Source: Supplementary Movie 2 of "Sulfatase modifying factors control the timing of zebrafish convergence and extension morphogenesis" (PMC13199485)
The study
The authors raise or remove sumf1 and sumf2 in zebrafish embryos and explants and examine convergence and extension, the cell movements that narrow and lengthen the body axis. sumf1 encodes an enzyme that activates sulfatases; sumf2 encodes its paralog and antagonist.

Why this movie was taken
To compare cell movements in intact live gastrulae. Nuclei were labelled with H2B-scarlet, imaged by spinning-disk confocal (100 µm z-stacks, 2 µm step, 20x) and tracked automatically with TrackMate in the dorsal hemisphere (dorsal and lateral cells). Only tracks are drawn, on black, coloured by mean speed; no colour key is visible. Mediolateral is the x direction. Seven labelled panels: top, WT Control, sumf1 OE, sumf2 OE; bottom, sumf1+sumf2 OE, MZsumf1-/-, MZsumf2-/-, MZsumf1-/-; MZsumf2-/-. OE = overexpression by mRNA injection; MZ = maternal-zygotic mutant. The series starts at 7 hours post fertilization; stacks were collected every 5 min. No clock or scale bar is visible.

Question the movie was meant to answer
How do the direction, speed and timing of cell movements compare between conditions?

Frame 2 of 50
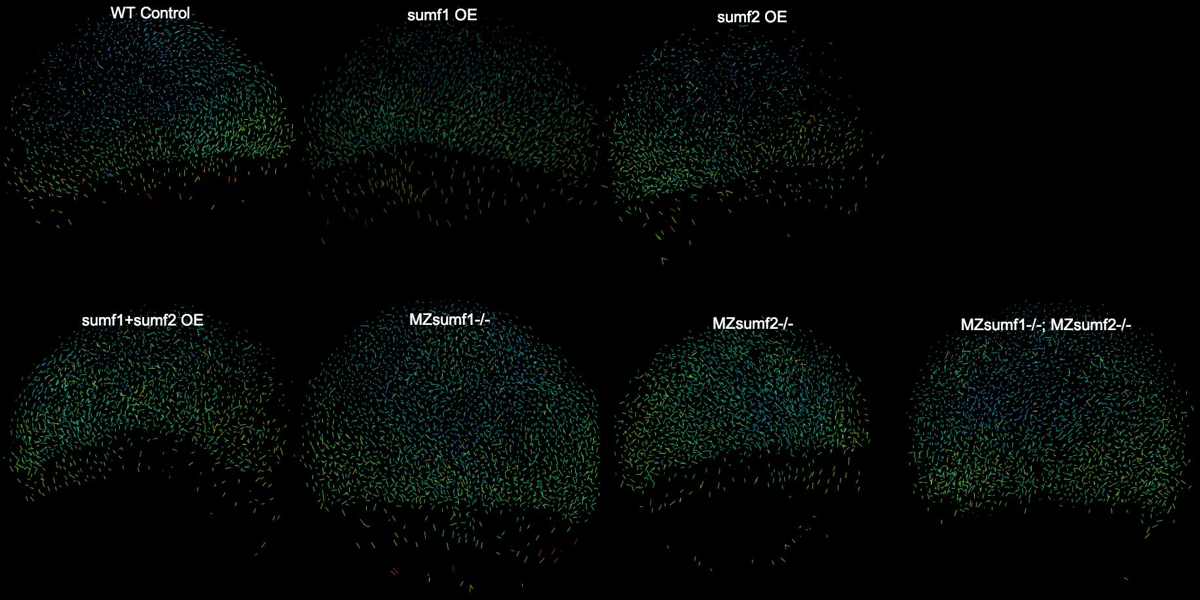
Each panel follows the nuclei of one zebrafish gastrula at about 7 hpf, when the blastoderm has spread past the yolk's equator. Normally, epiboly carries cells vegetally while mesendoderm internalizes at the margin. Lateral cells then converge dorsally, and dorsal cells polarize and intercalate mediolaterally, narrowing and lengthening the axis. Sumf1 activates sulfatases by converting a catalytic cysteine to formylglycine. Some of these enzymes trim sulfates from matrix and cell-surface glycosaminoglycans, so changing the Sumf1/Sumf2 balance could plausibly alter Wnt, BMP or FGF signalling, or the matrix cells crawl on. The comparison asks whether that balance affects when cells turn dorsally, how fast they move and how straight.

Now every embryo is still a broad cap with no narrowed axis. Tracks are only short steps, so persistence cannot yet be judged. In the wild type, cells near the margin take longer, largely vegetally directed steps, while those toward the animal pole barely move, as epiboly predicts. The sparse, long-stepping nuclei beyond the dense margin, plentiful in sumf1 OE and MZsumf1-/-, are probably yolk syncytial or enveloping-layer nuclei leading the deep cells. Margin height and curvature already differ between embryos, but staging or mounting tilt could explain that, so no genotype effect can be read yet.

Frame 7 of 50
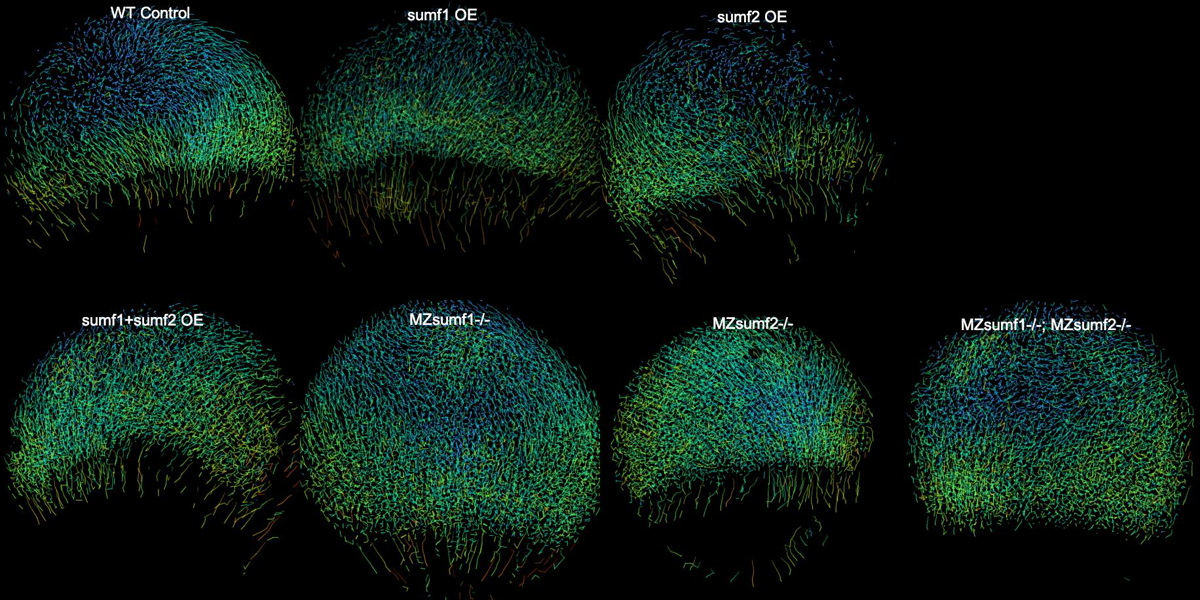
Epiboly still dominates in all the embryos: over about 25 minutes, if each frame is one stack, steps have joined into paths that let us judge persistence. In the wild type, cells near the margin travel in nearly parallel vegetal paths, while animal cells make short tracks. Neither a sustained dorsal turn nor a narrowed axis is visible, so strong convergence has probably not begun.

The sparse nuclei ahead of the margin move long and straight in most embryos. This fits yolk syncytial or enveloping-layer nuclei drawn vegetally by actomyosin in the yolk, known from other work to help drive epiboly.

MZsumf1-/- cells already follow smooth, aligned paths along the flanks. Many double-mutant tracks, and central MZsumf2-/- tracks, look shorter and more crooked, which may mean weaker guidance or simply a different stage or tilt. Because colour reports each track's mean speed, it cannot show when a cell accelerates.

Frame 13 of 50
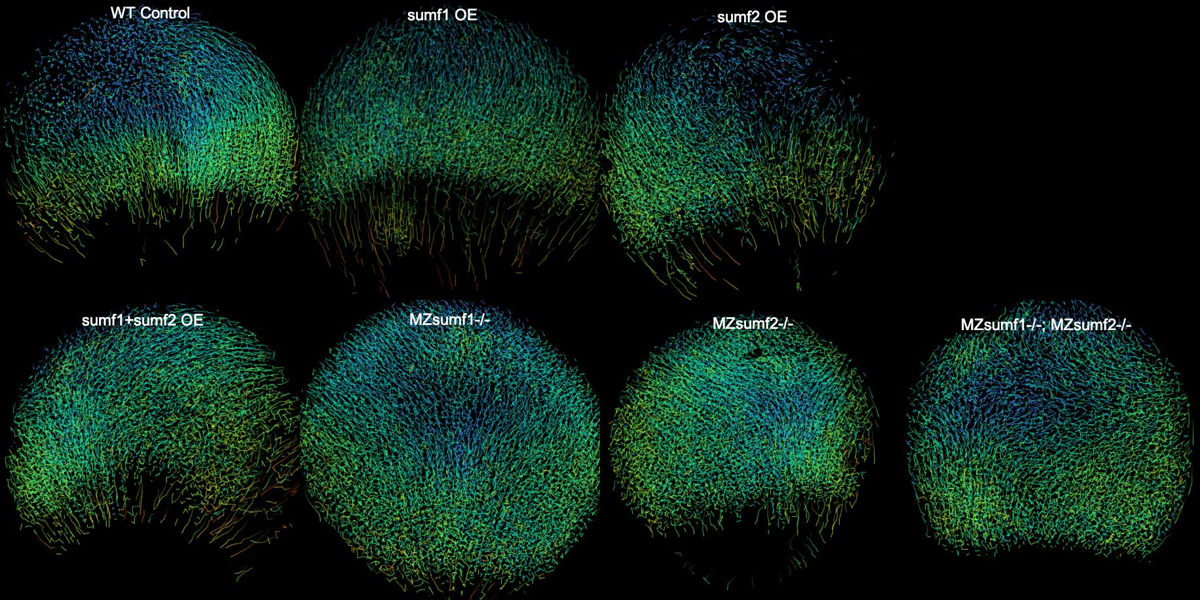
Epiboly continues to about 8 hpf, if each frame is one stack, and convergence is starting to add to it in some embryos. The dense margin has moved vegetally in every embryo, least in wild type and most in MZsumf1-/-, where tracked cells now fill almost the whole visible disc. That embryo is further advanced or tilted differently.

In the double mutant, cells on both flanks toward the animal pole now lengthen their tracks toward a slow central zone, and on one flank of sumf1+sumf2 OE cells run almost mediolaterally inward. These paths point to early dorsal convergence, because cells driven by epiboly alone would head for the vegetal pole. Oblique paths flanking the slow zone of MZsumf1-/- are harder to read, since vegetal movement over a curved surface also looks oblique, and no embryo has a clearly narrowed axis.

The double mutant's movement is regional: cells on one flank near the margin move in parallel toward the vegetal pole, while many near the margin on the other side keep short, crooked paths. That asymmetry could come from the embryo's orientation, so it is not evidence of a general guidance defect.

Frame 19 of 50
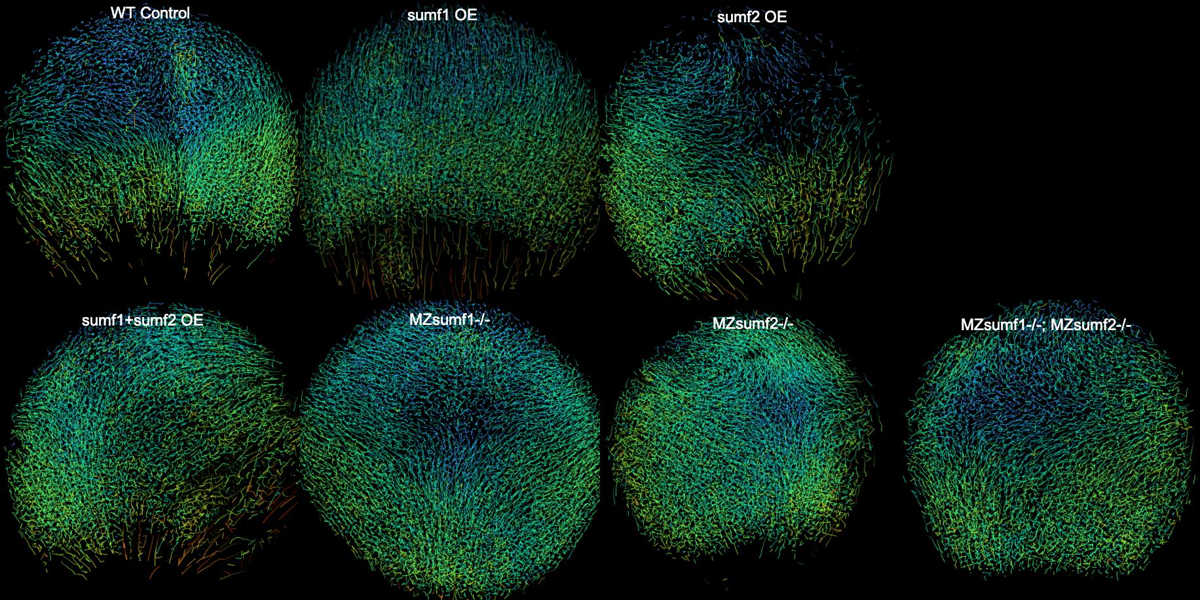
Convergence now adds clearly to epiboly in several embryos, at about 8.5 hpf if each frame is one stack. MZsumf1-/- cells sweep inward along both flanks in mirrored arcs around a slow zone. In wild type and sumf2 OE, cells on one flank lead the dorsal turn: their tracks flatten and lengthen toward the midline, while the opposite flank still runs largely vegetally. The double mutant keeps its inward flow. The slow zone need not contain idle cells, since opposing flows can cancel and local intercalation can produce little net displacement.

Cells near the animal end of the midline are beginning to turn toward the animal pole in sumf2 OE and wild type, while marginal cells continue vegetally. This fits the first sign of axis extension, which other work describes as cells leaving a dorsal divergence point anteriorly and posteriorly (PMC8481280).

MZsumf2-/- differs: animal cells tilt the same way on both sides of its slow patch, and its flank cells still advance vegetally without net inward movement. Most sumf1 OE cells likewise run in parallel toward the vegetal pole. Both may turn dorsally later, but a different viewing angle could look the same. Epiboly is not blocked in either, since the margin advances, and in sumf1 OE it is closing the gap on wild type.

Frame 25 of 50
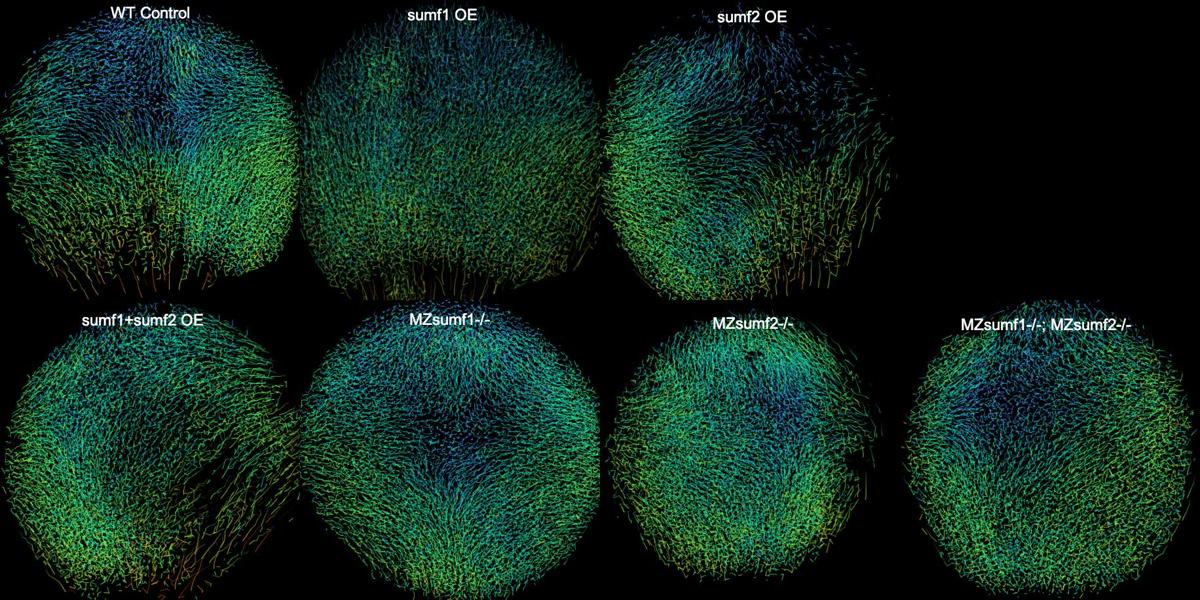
By about 9 hpf, if each frame is one stack, extension joins convergence while epiboly keeps covering the yolk. In wild type, sumf2 OE, MZsumf1-/- and MZsumf2-/-, cells at the animal end of the midline now lengthen their tracks toward the animal pole, opposite to epiboly. Cells below the slow zone continue vegetally in the first three. Tissue thus flows in from the sides and out at both ends, the saddle expected of convergence and extension. Epiboly alone would not send cells back toward the animal pole.

The deep-cell margin has advanced vegetally in wild type and sumf1 OE, and in sumf1+sumf2 OE it has largely left the visible face. MZsumf1-/- keeps mirrored inward flows. In sumf2 OE, one flank converges in long, aligned mediolateral paths while the sparser flank still runs vegetally. Cells of sumf1+sumf2 OE sweep in arcs around a region where tracks are thinning. Cells leaving could thin it, but lost tracking in deeper tissue could too.

MZsumf2-/- flank cells only begin to move inward. In sumf1 OE, most cells still head vegetally, with only a slight inward tilt on one flank. Its margin now lies about as far vegetally as wild type's, so a delayed dorsal turn would not simply reflect slow epiboly, though orientation still confounds it.

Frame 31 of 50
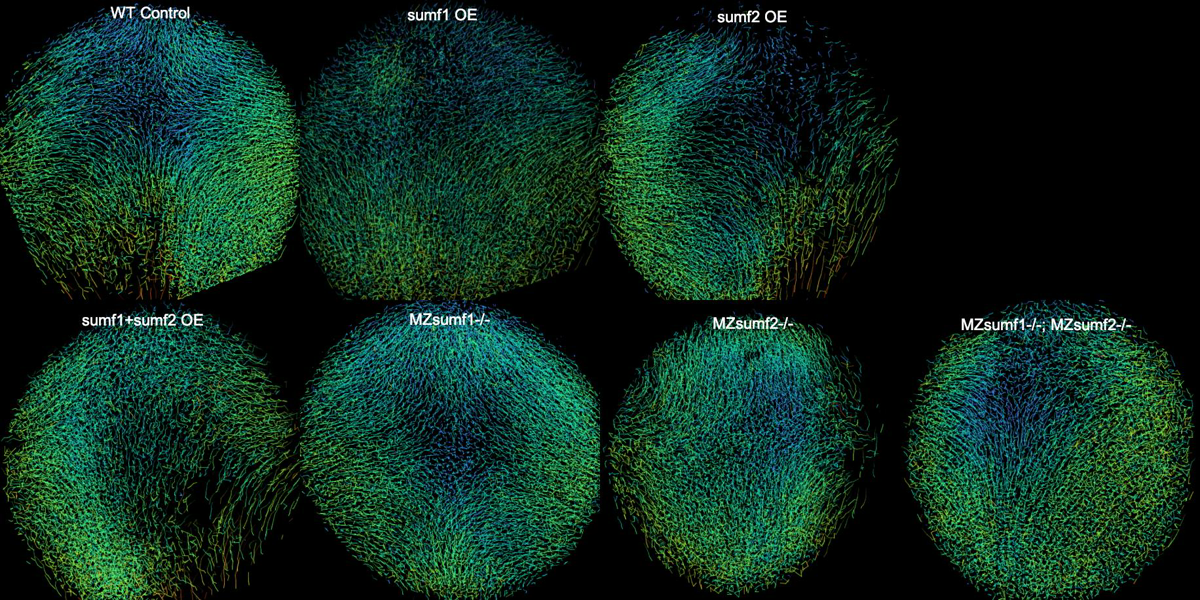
By about 9.5 hpf, if each frame is one stack, dorsal convergence rivals or exceeds epiboly in most embryos. Wild-type flank cells follow long arcs that flatten toward the mediolateral direction around a slow midline zone. The double mutant has a slow zone drawn out along its length, with tracks slanting toward it from both sides. MZsumf2-/- has a similar elongated stripe, and cells on both of its flanks now move inward, later than in MZsumf1-/-. Its animal cells run steeply toward the animal pole, so extension and convergence are both under way. This fits a forming dorsal axis: lateral cells arrive from both sides, and mediolateral intercalation probably turns narrowing into lengthening, though the tracks do not show cells exchanging neighbours.

In sumf1 OE, flank cells on both sides now tilt inward for the first time, as the fast leading nuclei disappear from the vegetal edge. Its dorsal turn therefore looks late rather than absent, with embryo orientation still a confounder. The straight lower edges in this embryo and wild type are probably limits of the imaged field, so yolk closure cannot be timed there.

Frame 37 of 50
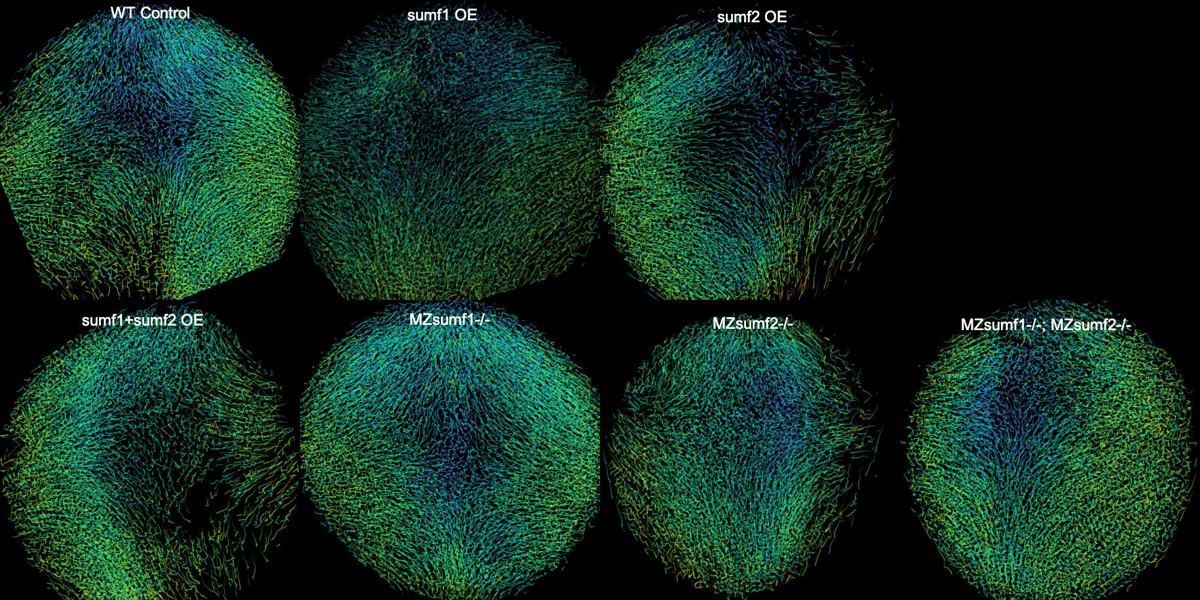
By about 10 hpf, if each frame is one stack, convergence dominates in most embryos and epiboly's contribution fades. In the wild type, the fastest vegetally directed tracks near the midline become fewer, and cells on both flanks now follow long arcs that meet along a slow midline. Yolk closure would remove the vegetal pull, though it lies out of view. On the sparser flank of sumf2 OE, which ran vegetally until now, cells begin to turn inward.

The slow central zone in MZsumf1-/- has become more drawn out along the axis between its mirrored flows, while MZsumf2-/- and the double mutant keep their elongated stripes. Losing either gene or both therefore does not abolish organized convergence. These zones probably mark the axis, where intercalation turns narrowing into lengthening, but they show low track speed, not measured tissue width.

In sumf1 OE, more flank tracks now slant inward from both sides, supporting a late turn rather than a lost one. Cells on the sparser flank of sumf1+sumf2 OE also turn from vegetal-oblique toward mediolateral paths. With one embryo per condition, orientation and staging still limit any speed ranking.

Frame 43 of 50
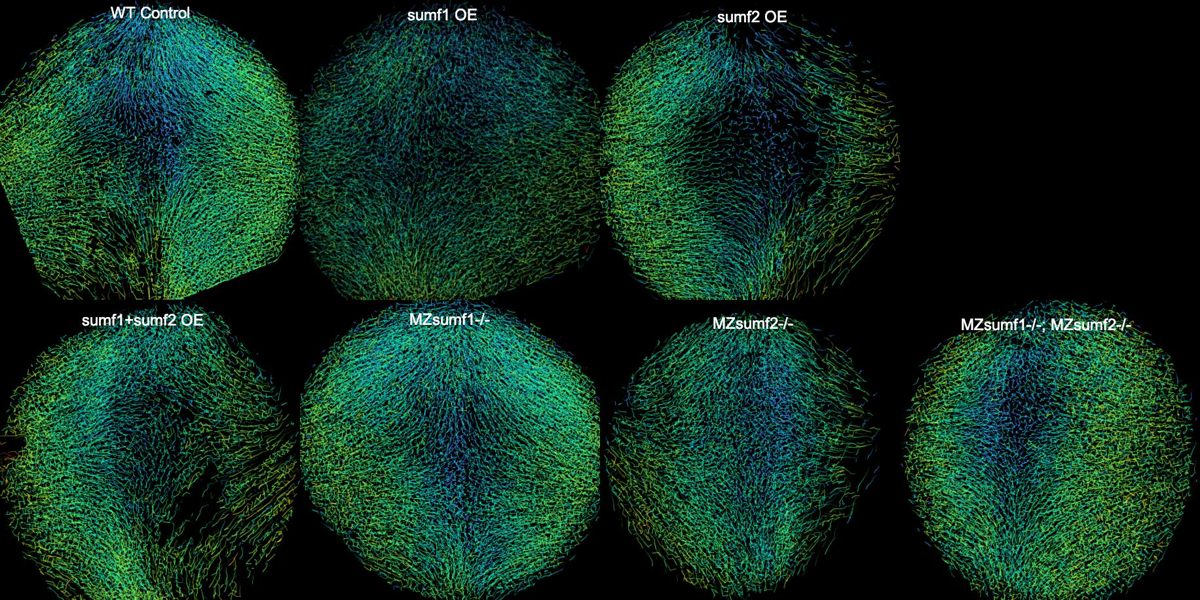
Convergence and extension now shape most of these embryos, at about 10.5 hpf if each frame is one stack, when zebrafish normally begin forming somites. Epiboly's signature keeps fading. In sumf2 OE, the fast vegetal tracks beside the midline thin out, and cells on the sparser flank swing further toward mediolateral paths, so its two flanks now mirror each other around a slow zone.

In MZsumf1-/- the slow zone has become a narrower, longer stripe, and in MZsumf2-/- a longer one. Flank tracks bend from mediolateral to axial as they near it, toward the animal pole above the zone and toward the vegetal pole below it. That is expected if arriving cells join an axis elongating at both ends. Intercalation probably drives this; residual vegetal movement could mimic the vegetal curves but not the animalward ones. The double mutant's slow zone is now about as narrow as those of the single mutants.

In sumf1 OE, many flank tracks have swung from oblique to nearly mediolateral, about as flat as in wild type, and midline cells begin to move animalward. A vegetal fan persists and no sharp midline stripe has formed. That favours a late start that is now catching up, with orientation still unresolved.

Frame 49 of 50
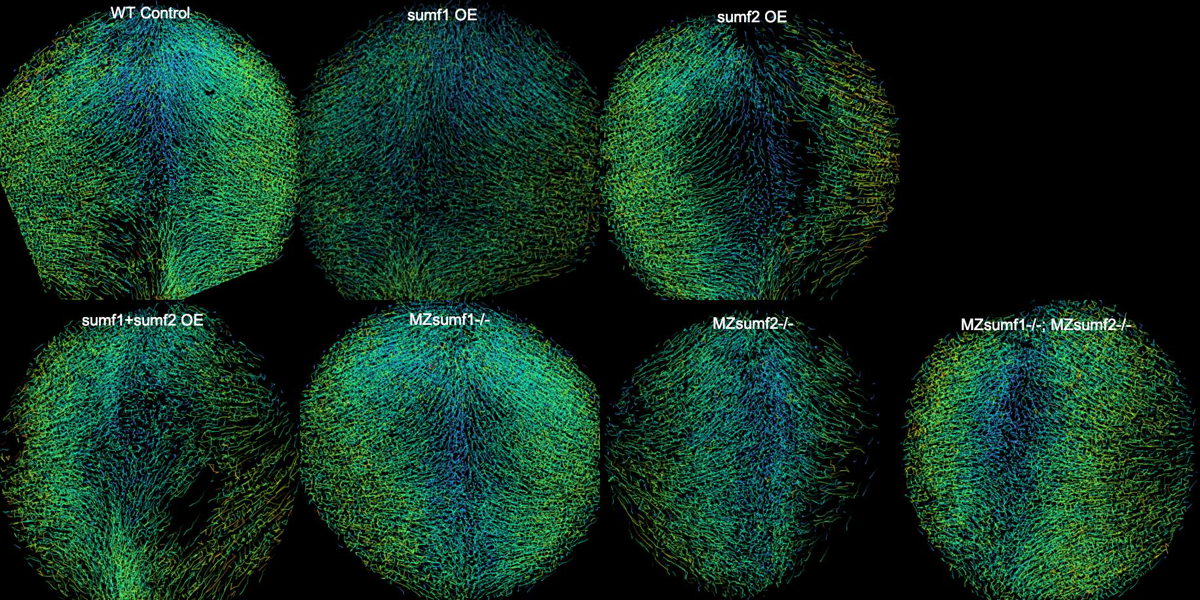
Convergence and extension continue to about 11 hpf, if each frame is one stack, and lateral cells now meet along a sharper midline in most embryos. In wild type, MZsumf1-/-, MZsumf2-/- and sumf2 OE, the slow zone has tightened into a narrower stripe, with flank tracks running mediolaterally and then bending axially beside it, animalward above and vegetally below. This fits arriving cells joining an axis that elongates at both ends, probably through intercalation. The double mutant keeps a stripe of similar width.

In sumf1 OE, mirrored flank tracks now slant onto a faint slow midline, which has narrowed but stays the broadest of the seven, and the vegetal fan has tightened. This favours late over lost convergence. In sumf1+sumf2 OE, cells from both flanks funnel into a tight vegetal bundle, and a faint slow streak appears above it, but the sparse region persists beside it and no sharp stripe forms.

All seven embryos therefore converge. The differences lie in timing and sharpness, and with one embryo each, staging and tilt could still explain them.

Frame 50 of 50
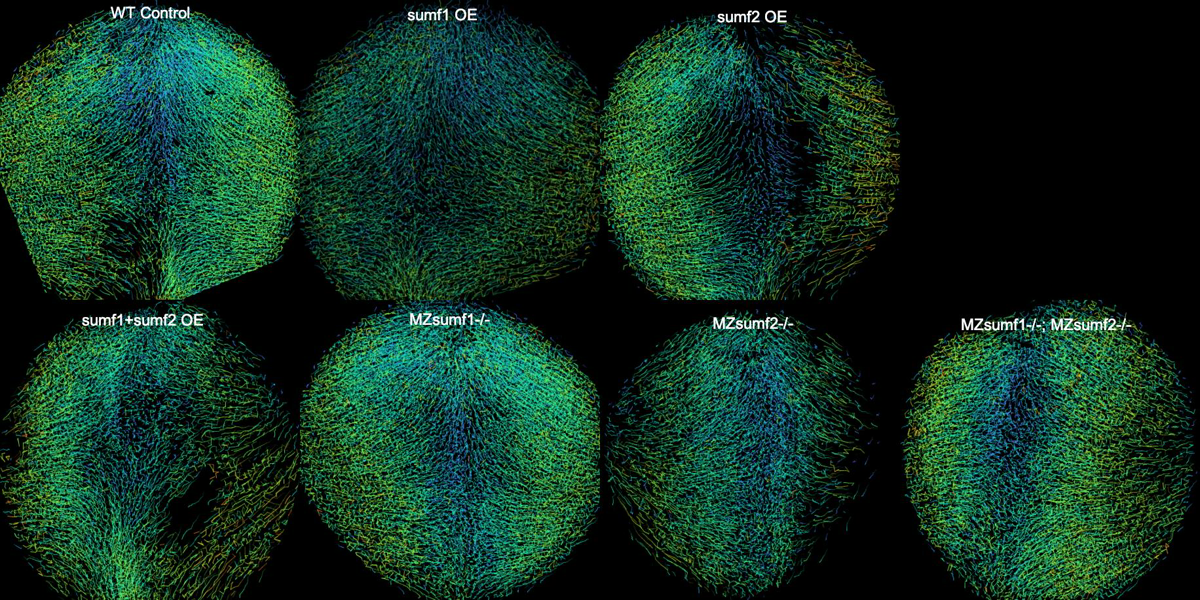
Over this last step, about five minutes if each frame is one stack, the flow pattern does not visibly change in any embryo. Convergence and extension are therefore still under way at about 11 hpf, with no sign of cells stopping. Wild-type flank cells keep arriving mediolaterally. Midline cells leave the slow zone in both directions, animalward above it and vegetally below it. That fits an axis extending at both ends, where small local intercalations add up to larger displacement away from a nearly stationary region. Residual vegetal flow could contribute only to the vegetal half.

MZsumf1-/-, MZsumf2-/- and the double mutant keep organized midline-directed flows, so neither gene is strictly required for them. sumf1 OE keeps its faint midline. sumf1+sumf2 OE keeps its sparse region, while its tracks still lengthen inward from both flanks. A sulfatase effect on timing or strength remains plausible, but needs axis measurements and replicate embryos.

